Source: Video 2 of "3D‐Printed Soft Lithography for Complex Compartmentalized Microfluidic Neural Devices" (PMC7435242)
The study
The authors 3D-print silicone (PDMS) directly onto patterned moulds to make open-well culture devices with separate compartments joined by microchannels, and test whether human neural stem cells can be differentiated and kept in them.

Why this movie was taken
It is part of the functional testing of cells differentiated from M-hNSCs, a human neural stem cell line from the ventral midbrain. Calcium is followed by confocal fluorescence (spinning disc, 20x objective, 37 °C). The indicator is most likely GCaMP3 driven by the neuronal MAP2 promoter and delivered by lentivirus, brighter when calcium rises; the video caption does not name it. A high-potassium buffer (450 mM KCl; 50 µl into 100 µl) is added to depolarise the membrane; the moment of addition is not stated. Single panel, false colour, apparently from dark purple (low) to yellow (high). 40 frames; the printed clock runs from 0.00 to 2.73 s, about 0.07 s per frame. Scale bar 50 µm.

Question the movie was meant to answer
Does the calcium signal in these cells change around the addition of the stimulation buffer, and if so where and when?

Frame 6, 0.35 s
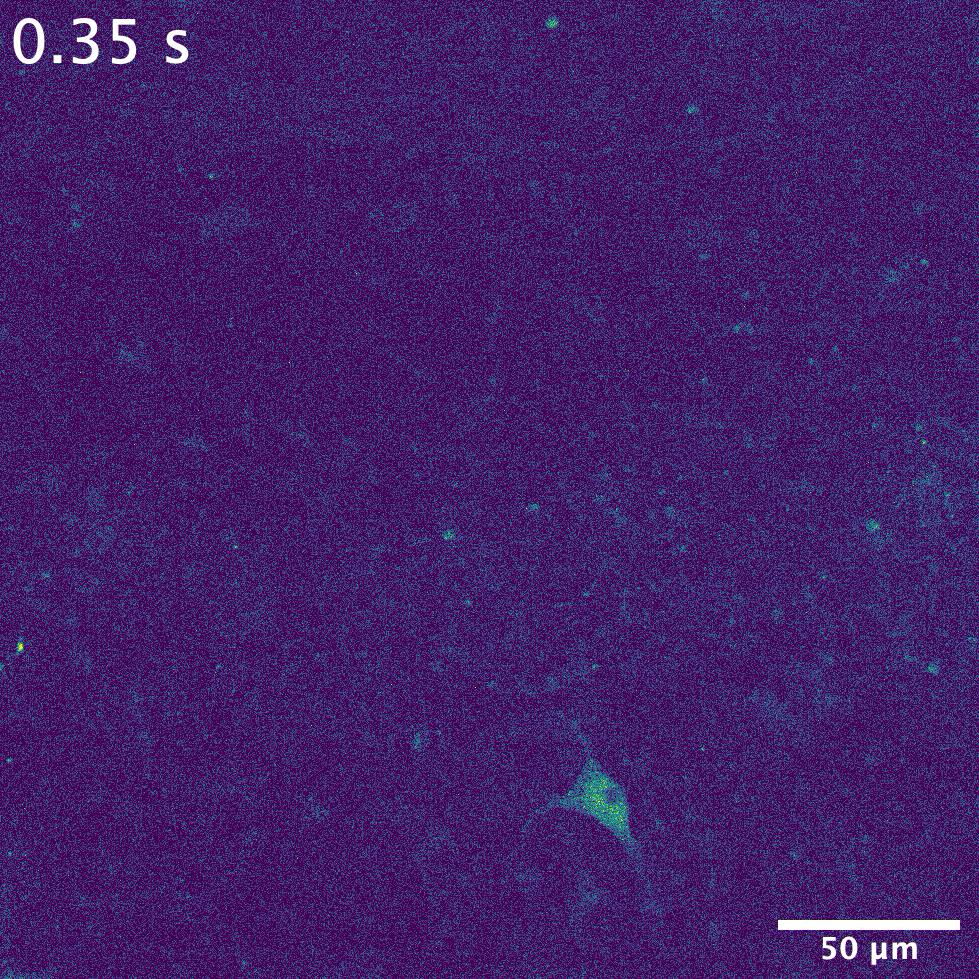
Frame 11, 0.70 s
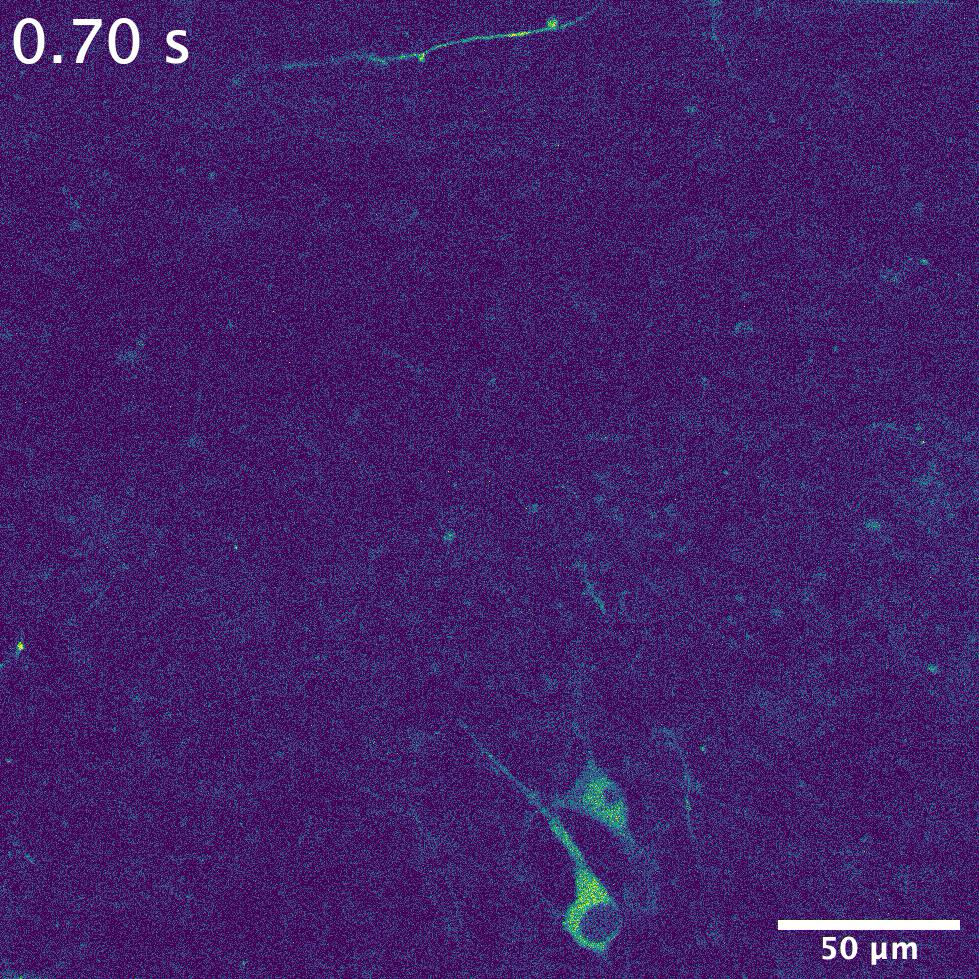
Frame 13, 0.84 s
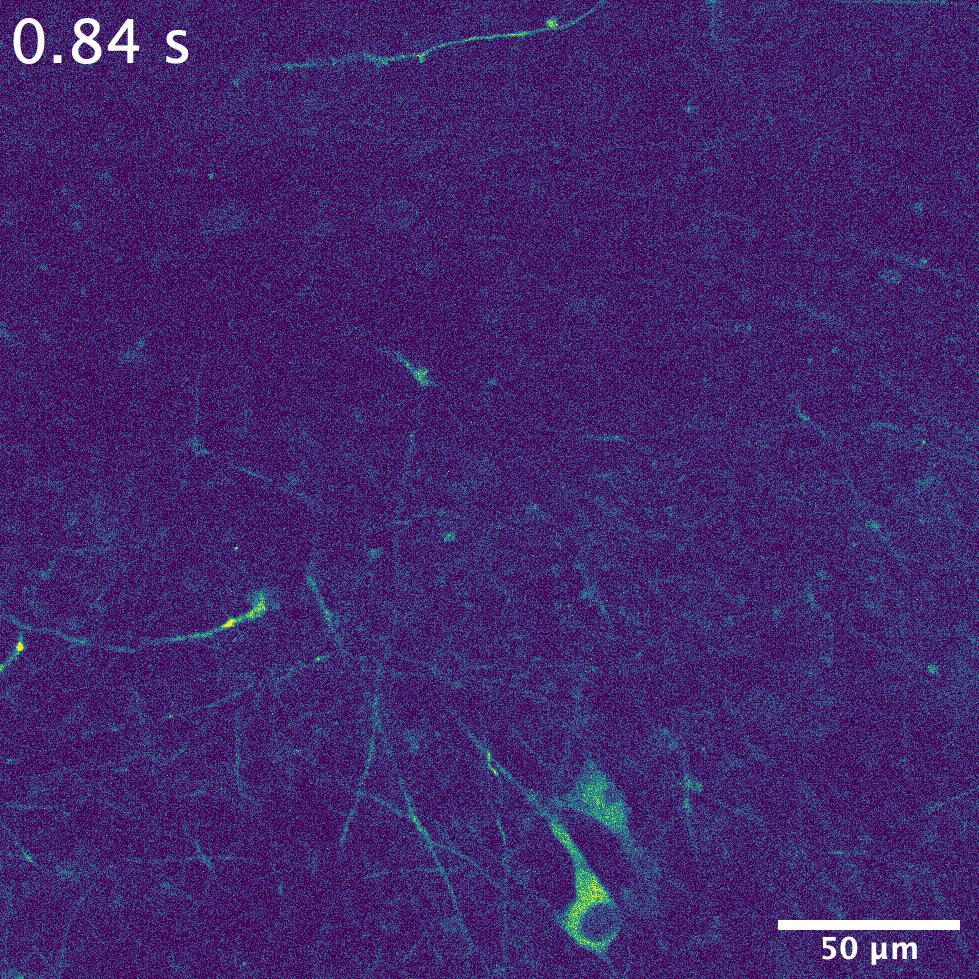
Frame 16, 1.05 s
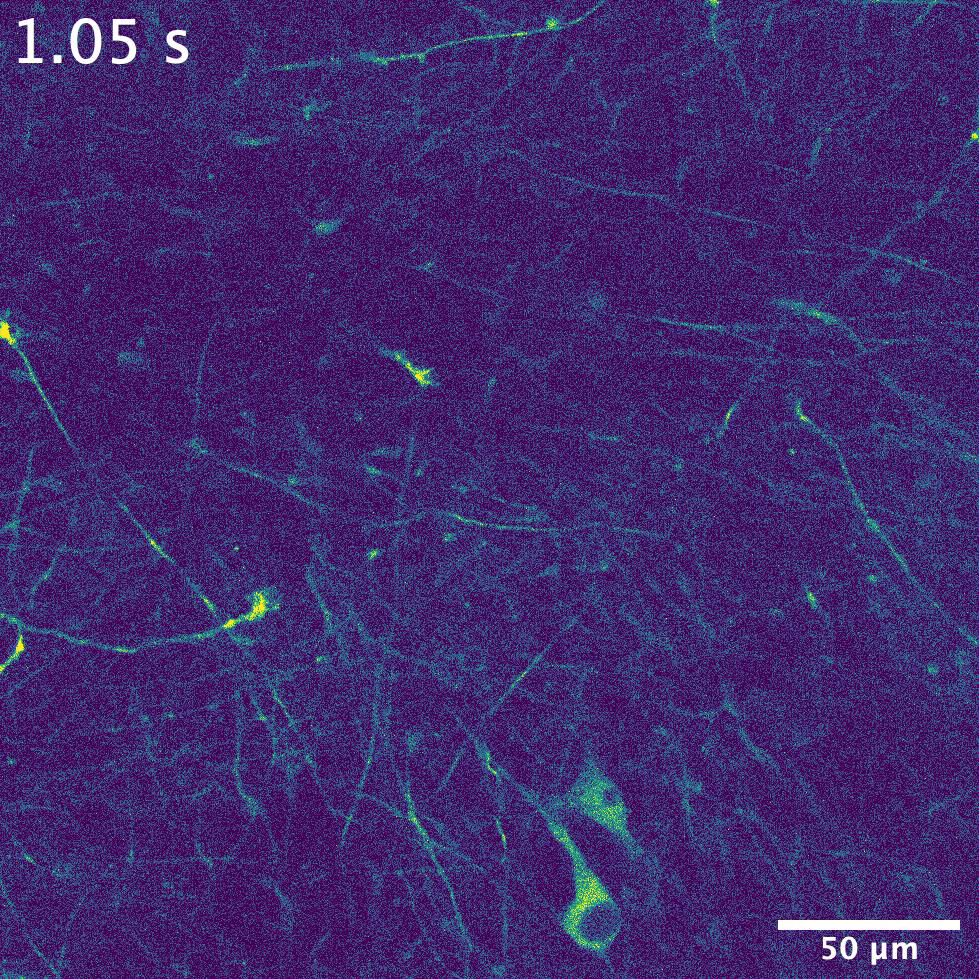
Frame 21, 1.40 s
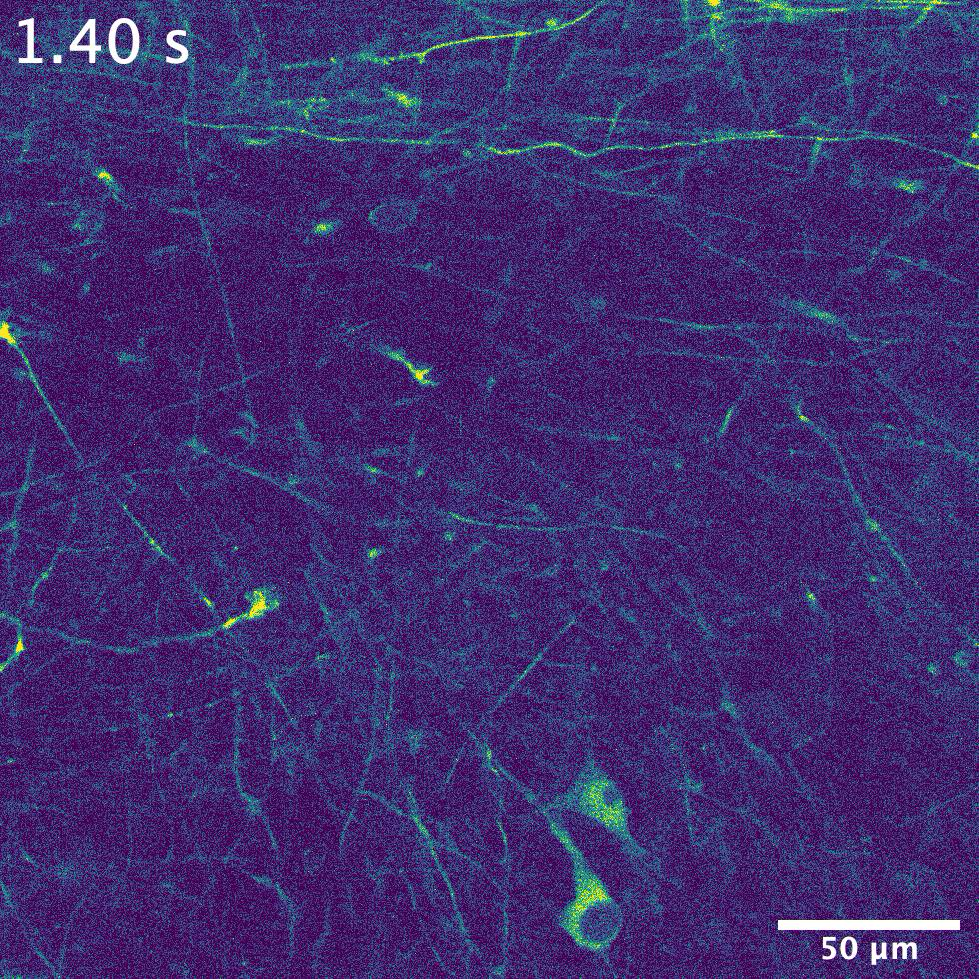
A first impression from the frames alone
The first distant neurite lights around a punctum that was already in focus, so calcium may rise at both ends of the field together while the later sweep is largely optical. Seen: a punctum on the far side is visible in every resting frame. At 0.70 s the far neurite appears running through this point, and by eye the punctum neither moves nor clearly dims. It can therefore act as a local focus reference, making a real calcium rise in this neurite more credible than in most far-side neurites. Its onset matches that of the second soma, while surrounding far-side neurites appear only at about 1.0-1.4 s. Inference: potassium may have reached both ends nearly together, with the apparent 0.3-0.4 mm/s front showing when each part of a tilted neurite mat enters focus. Alternatively, this neurite belongs to a cell whose soma or proximal process was depolarised elsewhere, and the signal arrived by action potentials. Either would undermine the simple reading of a buffer front crossing the field.

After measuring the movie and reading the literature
A far nerve fibre lit up ahead
When concentrated potassium was added to human stem-cell-derived neurons, one thin nerve fibre about 240 µm from the first cell body to respond brightened at the same moment as that cell, at least a quarter of a second before nearly all its neighbours, and brightened further when they did; the cause is untested.

What cannot be tested comes first. There is one recording, no tetrodotoxin, no tracer dye and no calcium-insensitive label, so the cause of the early rise is inference.

The movie asks whether potassium raises calcium in these neurons, and where first. Most of the field answers as a sweep: near neurites are half-risen around frame 12, the middle at 13-14, much of the far side at 16-21. One far neurite breaks the order. It appears in frame 10 together with the second soma, about 240 µm away. Counting objects on the far side, 5 of 50 start by frame 11; four are pieces of this neurite and the fifth is a structure at the top edge. The other 45 start at frame 14 or later, with none in between. The observation is confirmed, for one neurite and possibly a second.

The first reader used a bright punctum as a focus reference. It neither sharpens nor dims as the neurite appears, but it lies about 1 µm beside the neurite and is broad, so it is a weak reference for small shifts. The neurite itself shows no significant narrowing and no displacement. I conclude that calcium probably rose there. Against this, some lower puncta begin moving at frame 11 and others follow, and the first soma shifts half a micrometre.

The claim that the later sweep is largely optical is not supported, but my first dismissal was too strong. One late neurite is about 10% broader when faint than at peak, two others are borderline and several are too noisy to judge. Simple blur of that size cannot produce its roughly tenfold gain in contrast, but optical sectioning may contribute.

The trace also holds something the reader did not list. After the first rise there is a second, in 15 of 17 segments, around frames 16-19, when the surround rises. The partial drop between them is significant in only 3 of 17 segments. A staircase is thus firmer than a transient followed by a plateau.

The best reading is excitation carried along the neurite from elsewhere, then local depolarisation by potassium. A coincident spontaneous event and uneven mixing remain serious rivals. The paper reports only that the network responds, and plots spontaneous activity instead. Potassium on axons is already known to launch impulses far beyond the potassium, in isolated sensory axons. What remains is a suggestive single-neurite case, and a caution that onset order in bath-potassium movies may not map buffer arrival.

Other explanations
1. Coincident spontaneous transient, potassium arriving only at frames 16-19 (about 25%). For: spontaneous spikes of 100-300 ms, mean interval 1.1 s. Against: same frame as soma 2; none in the preceding 0.6 s; most of the neurite does not decay. Not excluded.
2. Uneven potassium mixing, reaching both ends almost together (about 17%). For: far onsets are not monotonic, some regions at y 30-90 being half-risen at frame 16-17, before the y 140 neurite at 20; a second early structure lies at the top edge; a staircase fits rising dose. Against: 45 of 50 far objects stay dark until frame 14 or later although some lie a few µm away.
3. Focus or mechanical shift (about 5% for the first rise). For: movement is real and near in time. Two lower puncta exceed 1 px from frame 11, several more by 13-16, and the upper punctum (109,691) from 13; some fade; soma 1 moves about 0.5 µm. The punctum is broad (FWHM about 2.6 µm), so it cannot exclude a sub-micrometre shift. Against: local width, position and punctum brightness; median displacement of 4 upper puncta is still 0.5-0.9 px, near resting scatter, in frames 10-14.
4. Display or compression artefact (under 3%). Against: nearly empty null maps.

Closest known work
Nearest, PMC3835735 (opened at passages): 30 mM KCl on isolated rat DRG axons evokes calcium rises in distant somata; lidocaine on the middle axon blocks it, so spikes run beyond the potassium. Left as new: only that in one bath-stimulated human neurite an early rise and a later local rise are separated in time, with the mechanism untested.
PMC4583387 (opened): electrically evoked spikes give lidocaine-sensitive neurite calcium signals across a 1 mm barrier; no potassium front.
PMC12839610 (opened at passages): some hippocampal cells, identified or presumed GABAergic, respond to KCl or other stimuli before others; cell-type delays, not neurite timing. A cell-type difference could also contribute here and is untested.
PMC7711227 (opened at passages): review of KCl depolarisation; global KCl cannot separate compartments; passages read give no spike-before-front timing.
PMC5101991 (opened at passages): KCl and local axonal calcium entry in branching; not rapid imaging.

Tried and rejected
Direct RGB colour-map inversion. Full-window punctum fit, whose late broadening comes from the adjacent neurite (refitted in 11 and 19). Core/edge sharpness ratio, denominator near zero. Direction of travel along the neurite, confounded by varicosities. First soma registration failed, replacement output truncated; soma shifts are from a check. Dip index as evidence of a transient: the far neurite scores 0.138 (resting SD 0.010) and the median of 63 objects is 0.031, but late dim objects reach 0.23, soma 2's noisy dendrite 0.139 and the automatic object containing the far neurite only 0.063; segment testing then found a drop in only 3 of 17. My earlier claim that the late neurites do not sharpen was withdrawn for y 140. Video 1 gives no control.

